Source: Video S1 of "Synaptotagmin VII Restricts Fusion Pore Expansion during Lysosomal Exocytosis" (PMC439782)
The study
The authors use total internal reflection fluorescence microscopy to follow individual lysosomes in mouse embryonic fibroblasts after cell calcium is raised, and compare wild-type cells with cells lacking synaptotagmin VII, a lysosomal member of a family of calcium-binding proteins.

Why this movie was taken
It is the wild-type example; a companion movie shows a knockout cell. A single living cell is filmed at 37 °C in one greyscale channel. The lysosome lumen is loaded with 70 kDa FITC–dextran. Only dye within roughly 100 nm of the coverslip is excited well, so brightness depends on closeness to the basal membrane; FITC is also dimmer in acid, as inside lysosomes. The cell was treated with 10 μM calcium ionophore A23187, and the movie starts 30 s after its addition. Images were taken at 5 per second and alternate frames are shown, about 0.4 s apart. The printed clock (mm:ss) counts from the start of the movie and reads 01:24 in the last usable frame. No scale bar.

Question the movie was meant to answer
What happens to individual labelled lysosomes near the basal membrane after calcium is raised, when, and how does each one's fluorescence change?

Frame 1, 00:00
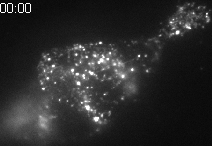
This fibroblast has taken up FITC–dextran by endocytosis and delivered it to its lysosomes, the acidic degradative organelles that microtubule motors carry between the cell centre and periphery. In other work, some lysosomes also act as calcium-regulated secretory organelles: synaptotagmin VII on their membrane senses calcium and works with SNARE proteins to drive fusion with the plasma membrane, which helps repair wounds. A23187 lets calcium into the cytosol without any receptor, so the experiment tests which lysosomes at the basal membrane respond, and how fully they empty. A fusing lysosome should brighten as its lumen neutralises, then lose its dextran as a spreading cloud; a lysosome that merely moves away from the membrane should dim without a cloud.

Thirty seconds into ionophore, many lysosomes still hold their dye as compact, separate spots, packed beneath the main cell body and in a lobe joined to it by a sparsely populated, narrow stretch. Bright spots lie beside faint ones, probably reflecting differences in distance from the membrane, dye load and pH. The diffuse patches are probably out-of-focus fluorescence from deeper dye, so I would not read them as release. One frame cannot show whether any lysosome has already fused.

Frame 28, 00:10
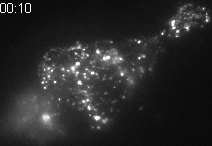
Lysosomes have probably begun to fuse with the basal membrane at two places, while most keep their dye, so calcium has not triggered wholesale emptying by about 40 s in ionophore. In the lower arm, a large lysosome flares at 00:02 within about 0.4 s and its halo clears in about 1 s; the dye there then falls below its starting level, as loss through a fusion pore should look. At 00:06 a similar halo opens beside a bright mid-body lysosome and clears within about 2 s. That lysosome keeps its dye, so a fainter neighbour may be the source. A bright lysosome at the upper margin instead fades over about 3 s without a cloud, which fits withdrawal better.

Other lysosomes hold their place, probably tethered or confined by cortical actin, or shift by short steps, and new bright spots appear in the narrow stretch and at the lobe's inner edge.

The diffuse patch beside the main body fades over seconds, too slowly for a release burst, supporting deeper dye. A compact spot brightens in the other hazy region and persists, perhaps by approaching the membrane; A23187 can also exchange calcium for protons, so de-acidification without fusion is possible.

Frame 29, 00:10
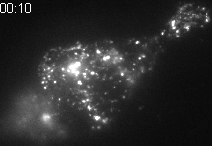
A lysosome in a cluster within the main cell body has very probably just fused with the basal plasma membrane, about 40 s into ionophore, in a far larger burst than those at 00:02 and 00:06. Between consecutive frames, about 0.4 s apart, the dye there flares and a glow spreads beyond the original spots, while neighbouring lysosomes barely change. An opening fusion pore would explain both: protons escape, FITC brightens as the lumen neutralises, and dextran begins to spread in the thin gap between cell and coverslip. Approach to the membrane could brighten a lysosome but should leave it compact, and ionophore-driven de-acidification alone would not produce a halo.

Saturation and glare exaggerate the flare's size, so I cannot tell whether one lysosome or several adjoining ones fused. The local response suggests that calcium reaches many lysosomes but only a few are docked and ready, though nothing in the movie reports SNAREs or synaptotagmin VII at this site. Whether the dextran empties fully or partly is still open; the halo should now disperse quickly if this is release.

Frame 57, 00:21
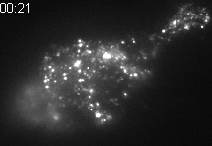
Lysosomes keep fusing one at a time, with three more probable events after the 00:10 halo disperses within about 2 s. Two spots at that site are bright again by 00:15 and persist, so either some dextran stayed inside or unfused neighbours moved in; the crowding hides which.

At 00:13 a mid-body lysosome flares with a halo, and 0.4 s later the cloud has gone and only a fainter spot remains, as fast release should look. At 00:14 a halo opens at the margin far from the lobe and clears in about 2 s, but the compact lysosomes there recover, so its source is hidden. At 00:18 an isolated lysosome in the lower arm is replaced by a broad cloud that mostly clears within 1–2 s and leaves no bright spot: the clearest case so far of a lysosome losing nearly all its visible dye.

A larger cluster near the upper margin instead swells and brightens over seconds and stays bright, which fits lysosomes gathering, approaching the membrane or losing acidity. Compact spots also emerge from the haze at the body's edge nearest the lobe. Most lysosomes still hold their dye at about 50 s in ionophore.

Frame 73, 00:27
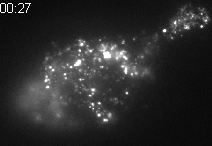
The lysosomes mostly redistribute in this interval, with one small probable release. At 00:24 a faint haze flashes among small mid-body lysosomes for a single frame, and one of them is dimmer afterwards; flare followed by net dye loss fits fusion, but the signal is weak. At the body's edge facing the lobe, a lysosome that has brightened by 00:26 loses more than half its contrast within about 0.4 s. No flare or widening cloud accompanies that loss, so withdrawal into the deeper haze fits it better than release.

Beside the persistently bright upper cluster, hazy dye resolves over seconds into distinct spots, probably lysosomes reaching the basal membrane. Its lasting brightness still argues against full emptying. In the lower arm, the brightest lysosome dims without a cloud while a neighbour brightens, as unequal shifts in depth or pH could produce.

Lysosomes in the lower body also shift toward the lobe, more than those at the far margin, perhaps because calcium is making the actomyosin cortex contract. Nearly a minute into ionophore, most lysosomes still retain dye.

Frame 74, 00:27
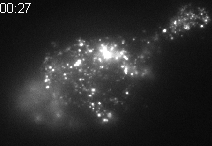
A lysosome in or beside the persistently bright upper cluster has very probably fused with the basal plasma membrane, about 57 s into ionophore. Within about 0.4 s, dye flares between the cluster and the neighbouring spots toward the cell margin, and a glow spreads well beyond them, while lysosomes in the lower arm and distant lobe barely change. As in the 00:10 flare, pore opening would explain both the sudden gain, as the lumen neutralises, and the halo, as dextran enters the gap beneath the cell. Approach or de-acidification alone should leave the dye compact.

The cluster's earlier slow brightening may therefore have been lysosomes gathering or docking at this site before one fused, though that link is a guess. Saturation hides whether one or several opened. A separate small spot appearing in the narrow stretch has no cloud, so it probably moved into reach of the membrane. Rapid dispersal of the halo would now support release, and what remains will show how complete it was.

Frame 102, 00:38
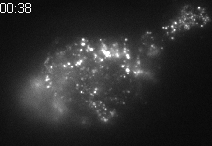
An isolated lysosome between the upper cluster and the lower arm, near the cell edge, gives the clearest single-lysosome fusion so far. Its dye is compact at 00:28; 0.4 s later, at 00:29, a cloud many times the spot's width replaces it, and only faint spots remain by 00:31. The total light around it rises before it falls, which withdrawal or defocus would not do but lumen neutralisation followed by dextran escape would. A faint spot at the old position means some dextran may be retained, or a neighbour may be showing.

The glow from the 00:27 flare is gone within about 2 s, as expected if dextran escaped, so exocytosis there looks more secure. Compact bright lysosomes remain at that site through 00:38, so emptying was either partial or confined to one member of the cluster; crowding still hides which.

Several lysosomes in the lower arm dim without clear clouds, leaving the cause open. Others emerge in the narrow stretch from about 00:32, and haze at the facing edge becomes a streak, probably as organelles or the membrane shift closer to the coverslip. About 68 s into ionophore, most lysosomes remain loaded.

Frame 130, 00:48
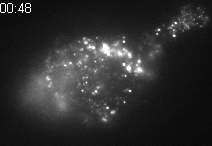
Lysosomes are mainly being redistributed and changing brightness over seconds, and I see no haloed burst, the first interval of this length without one. Fusion has therefore paused even though ionophore is still present. At the body's edge facing the lobe, one lysosome brightens by 00:40 and persists, while the hazy streak beside it condenses into a bright, compact group by 00:46–00:48. Lysosomes have probably gathered there or come closer to the basal membrane. The upper cluster also ends brighter, so this site still holds much dye after its probable fusion event.

A cluster in the upper body loses brightness gradually after 00:41, as do many lysosomes in the distal lobe and lower arm. Without clouds, withdrawal fits better than abrupt emptying, though slow partial leakage remains possible. A faint haze grows beside a lower-body lysosome around 00:45 but lingers for seconds, making it a weak release candidate.

Two lysosomes newly visible in the narrow stretch at 00:48 probably travelled out of the lobe. About 78 s into ionophore, fusion looks intermittent under a sustained stimulus.

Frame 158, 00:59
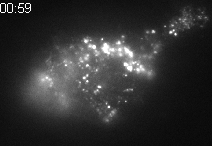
Fusion resumes after a pause of about 22 s: a lysosome in the persistently bright upper cluster has very probably fused with the basal membrane at 00:51, about 81 s into ionophore. Within about 0.4 s a glow spreads around the cluster toward the nearby cell margin, on a scale like that of the 00:27 flare. Most of it is gone within about 2 s while compact dye remains. Dextran escaping through a fusion pore fits both the spread and the rapid clearing. The core brightens again by 00:57, so loaded neighbours have probably moved in, or release was partial.

At the edge facing the lobe, a lysosome stays bright until about 00:54, drops to a faint spot within about 0.4 s, is bright again by 00:57, and is lost as quickly at 00:58. Neither loss begins with a flare or a spreading cloud. The recovery argues that the first was a move away from the membrane, so withdrawal is the likelier reading of the second too.

The pair in the narrow stretch advances toward the main body, supporting the earlier suggestion of travel from the lobe, probably along microtubules. Most lysosomes remain loaded.

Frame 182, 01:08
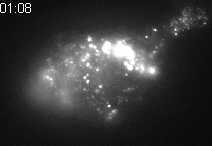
Lysosomes in the upper body are now fusing every few seconds. At 01:01 a lysosome between the two bright clusters flares and a haze spreads to the margin, leaving it fainter; at 01:03 another flares on the cluster's body side; at 01:07 a group nearer the cell centre flares with a wide halo that mostly clears within about 0.4 s. The largest of these comes at 01:08, about 98 s into ionophore, when dye between the two bright clusters saturates and a glow spreads toward the cell margin, while lysosomes in the lower body and lobe barely change. Lumen neutralisation plus escaping dextran fits these local jumps; dispersal of the latest glow would confirm it.

Fusion again occurs among crowded lysosomes, so this region may be favoured for docking, though its greater dye content also makes events easier to see. The earlier flares were more widely scattered over the cell body.

At the edge facing the lobe, a compact lysosome emerges from the haze by about 01:02, brightens until about 01:05 and persists. This gradual gain without a halo suggests approach to the membrane or de-acidification.

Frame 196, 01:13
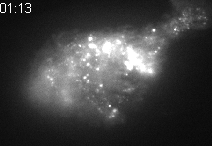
Lysosomes are fusing at their highest rate so far, at several sites within about 5 s. The bright lysosome at the band's tip flares at 01:09 and its compact dye is replaced by haze. The rest of the band then brightens over about 1 s and peaks at 01:11, probably several neighbours opening in succession. At 01:11 a lysosome in the distal lobe also flares, its cloud spreads through the inner lobe, and its spot loses over half its contrast within 2 s, the first clear event there. The upper cluster flares at 01:13 and loses about 40% of the added light within about 0.4 s. Compact dye remains in the band and cluster, so emptying is again partial or limited to some members. In the narrow stretch, an isolated lysosome gives way after 01:12 to fainter spots without a flare, leaving withdrawal possible.

A diffuse signal beneath the cell rises with the flares, most steeply at 01:11, and stays up after their glare has gone; by 01:13 it outlines the narrow stretch and lobe. Released dextran may be held in the thin gap under the cell, with dark streaks perhaps marking tight adhesions. Leakage from damaged lysosomes into the cytosol could look similar; rapid washout would favour the gap.

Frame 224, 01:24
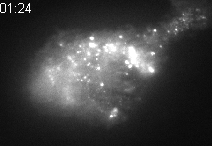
Lysosomes in the upper cluster probably fuse again at least twice in this interval. The site shrinks by 01:15, flares with a surrounding glow at 01:17, resolves into separate spots by 01:19, flares more weakly at 01:21 and dims again by 01:22. A neighbouring group on its body side also flares at 01:17, within about 0.4 s of the cluster, and its spots stay fainter afterwards, so release spreads beyond one site. Successive fusion of crowded neighbours fits, as does one partly emptied lysosome whose pore reopens. The adjoining band toward the lower arm loses its glow more slowly, leaving compact lysosomes.

The diffuse signal persists beneath the body and faintly outlines the lobe for over 10 s, falling only by about a fifth in the narrow stretch. Without rapid washout, my trapped-dextran explanation weakens; slow escape from a tight gap or dye leaked into the cytosol remain possible.

A small lysosome near the lower body's tip disappears by 01:19 without a cloud, so its fate is unclear, while others appear in the narrow stretch. About 114 s into ionophore, many lysosomes remain loaded: calcium has produced local, intermittent and often apparently incomplete release, not wholesale emptying. Only the knockout comparison can show what synaptotagmin VII contributes.

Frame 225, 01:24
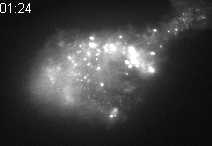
Most lysosomes hold their position and dye over this last 0.4 s, including the large upper clusters and the pair at the lower body's tip, so no new large flare closes the recording.

One isolated lysosome near the upper margin, on the side away from the lobe, loses about a third of its contrast and blurs into slight haze, continuing a fade that began about 1 s earlier. With no flare and a gradual start, withdrawal from the membrane fits better than dextran escaping through a fusion pore. Without a later frame I would not count it as release. A nearby lysosome becomes brighter and more compact, probably by a small shift toward the membrane.

The diffuse signal has not visibly changed, so its origin stays open. About 114 s into ionophore, many lysosomes still hold dextran, consistent with release limited to some of them.

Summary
Lysosomes in this fibroblast respond to raised calcium one by one or in small groups. In other work, synaptotagmin VII is described as the calcium sensor that acts with SNAREs to fuse lysosomes with the plasma membrane (PMC7764620). Fusion should neutralise the lumen, brightening FITC, and let dextran spread.

At 00:00, 30 s into ionophore, many lysosomes already lie near the basal membrane as compact spots. Probable fusions, seen as local flares with halos that mostly clear within about 2 s, come in two bouts. In the first, 00:02–00:29, about eight are scattered over the body. None is seen for about 22 s. In the second, 00:51–01:21, they recur every few seconds, mostly in upper-body clusters and the band facing the lobe, with one in the lobe at 01:11. Elsewhere lysosomes shift, appear or dim over seconds, probably by moving along or away from the membrane.

A diffuse signal rises with the later flares, most steeply at 01:11. By 01:24 fewer distinct spots remain in the lower body and lobe, but many lysosomes still hold dye.

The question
The movie answers much of it. Individual lysosomes very probably fuse between about 32 and 111 s after ionophore, flaring within about 0.4 s and then losing a spreading cloud. The isolated events at 00:18 and 00:29 show this best: each compact spot becomes a cloud, leaving little or no dye at 00:18 and a faint remnant at 00:29. In clusters (00:10, 00:27, 01:08, 01:13, 01:17) compact dye persists, suggesting partial release or unfused neighbours. Most other lysosomes stay loaded, or dim without a cloud.

Crowding and saturation hide how many fused in clusters and how fully each emptied. Events before 00:00 are unseen. In the companion knockout cell, filmed from ionophore addition, a wave of flares floods most of the cell at about 00:10–00:17, the glow clears over the next 10 s or so, and few compact spots remain by 00:41. So fusion can occur without synaptotagmin VII, which may restrain its extent. That rests on one cell each, with different start times and uncorrected bleaching.

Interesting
1. Fusion moves from scattered sites before 00:29 to the upper-body clusters and lobe-facing band after 00:51. The clusters grow brighter meanwhile, so this could mark a favoured docking site, or lysosomes fusing with one another before release. The shift is fairly certain; its cause is not, since more dye makes events easier to see. Test: map events against lysosome density while imaging cortical actin and calcium, and mix two dextran colours to detect lysosome–lysosome fusion.

2. Late diffuse signal fills the lobe's outline and persists for over 10 s. It rises with the flares, which favours released dextran trapped beneath the cell, but lysosomes may also have leaked into the cytosol. The signal is clear; its source is open. Test: add a cell-impermeant FITC quencher, and look for galectin-3 on damaged lysosomes.

3. Lysosomes at the far margin and lower arm shift steadily toward the lobe, by roughly a tenth of the body's length, while the lobe hardly moves. That rules out simple drift and suggests contraction of the cell body. The shift is certain, contraction less so. Test: label the membrane and inhibit myosin II.

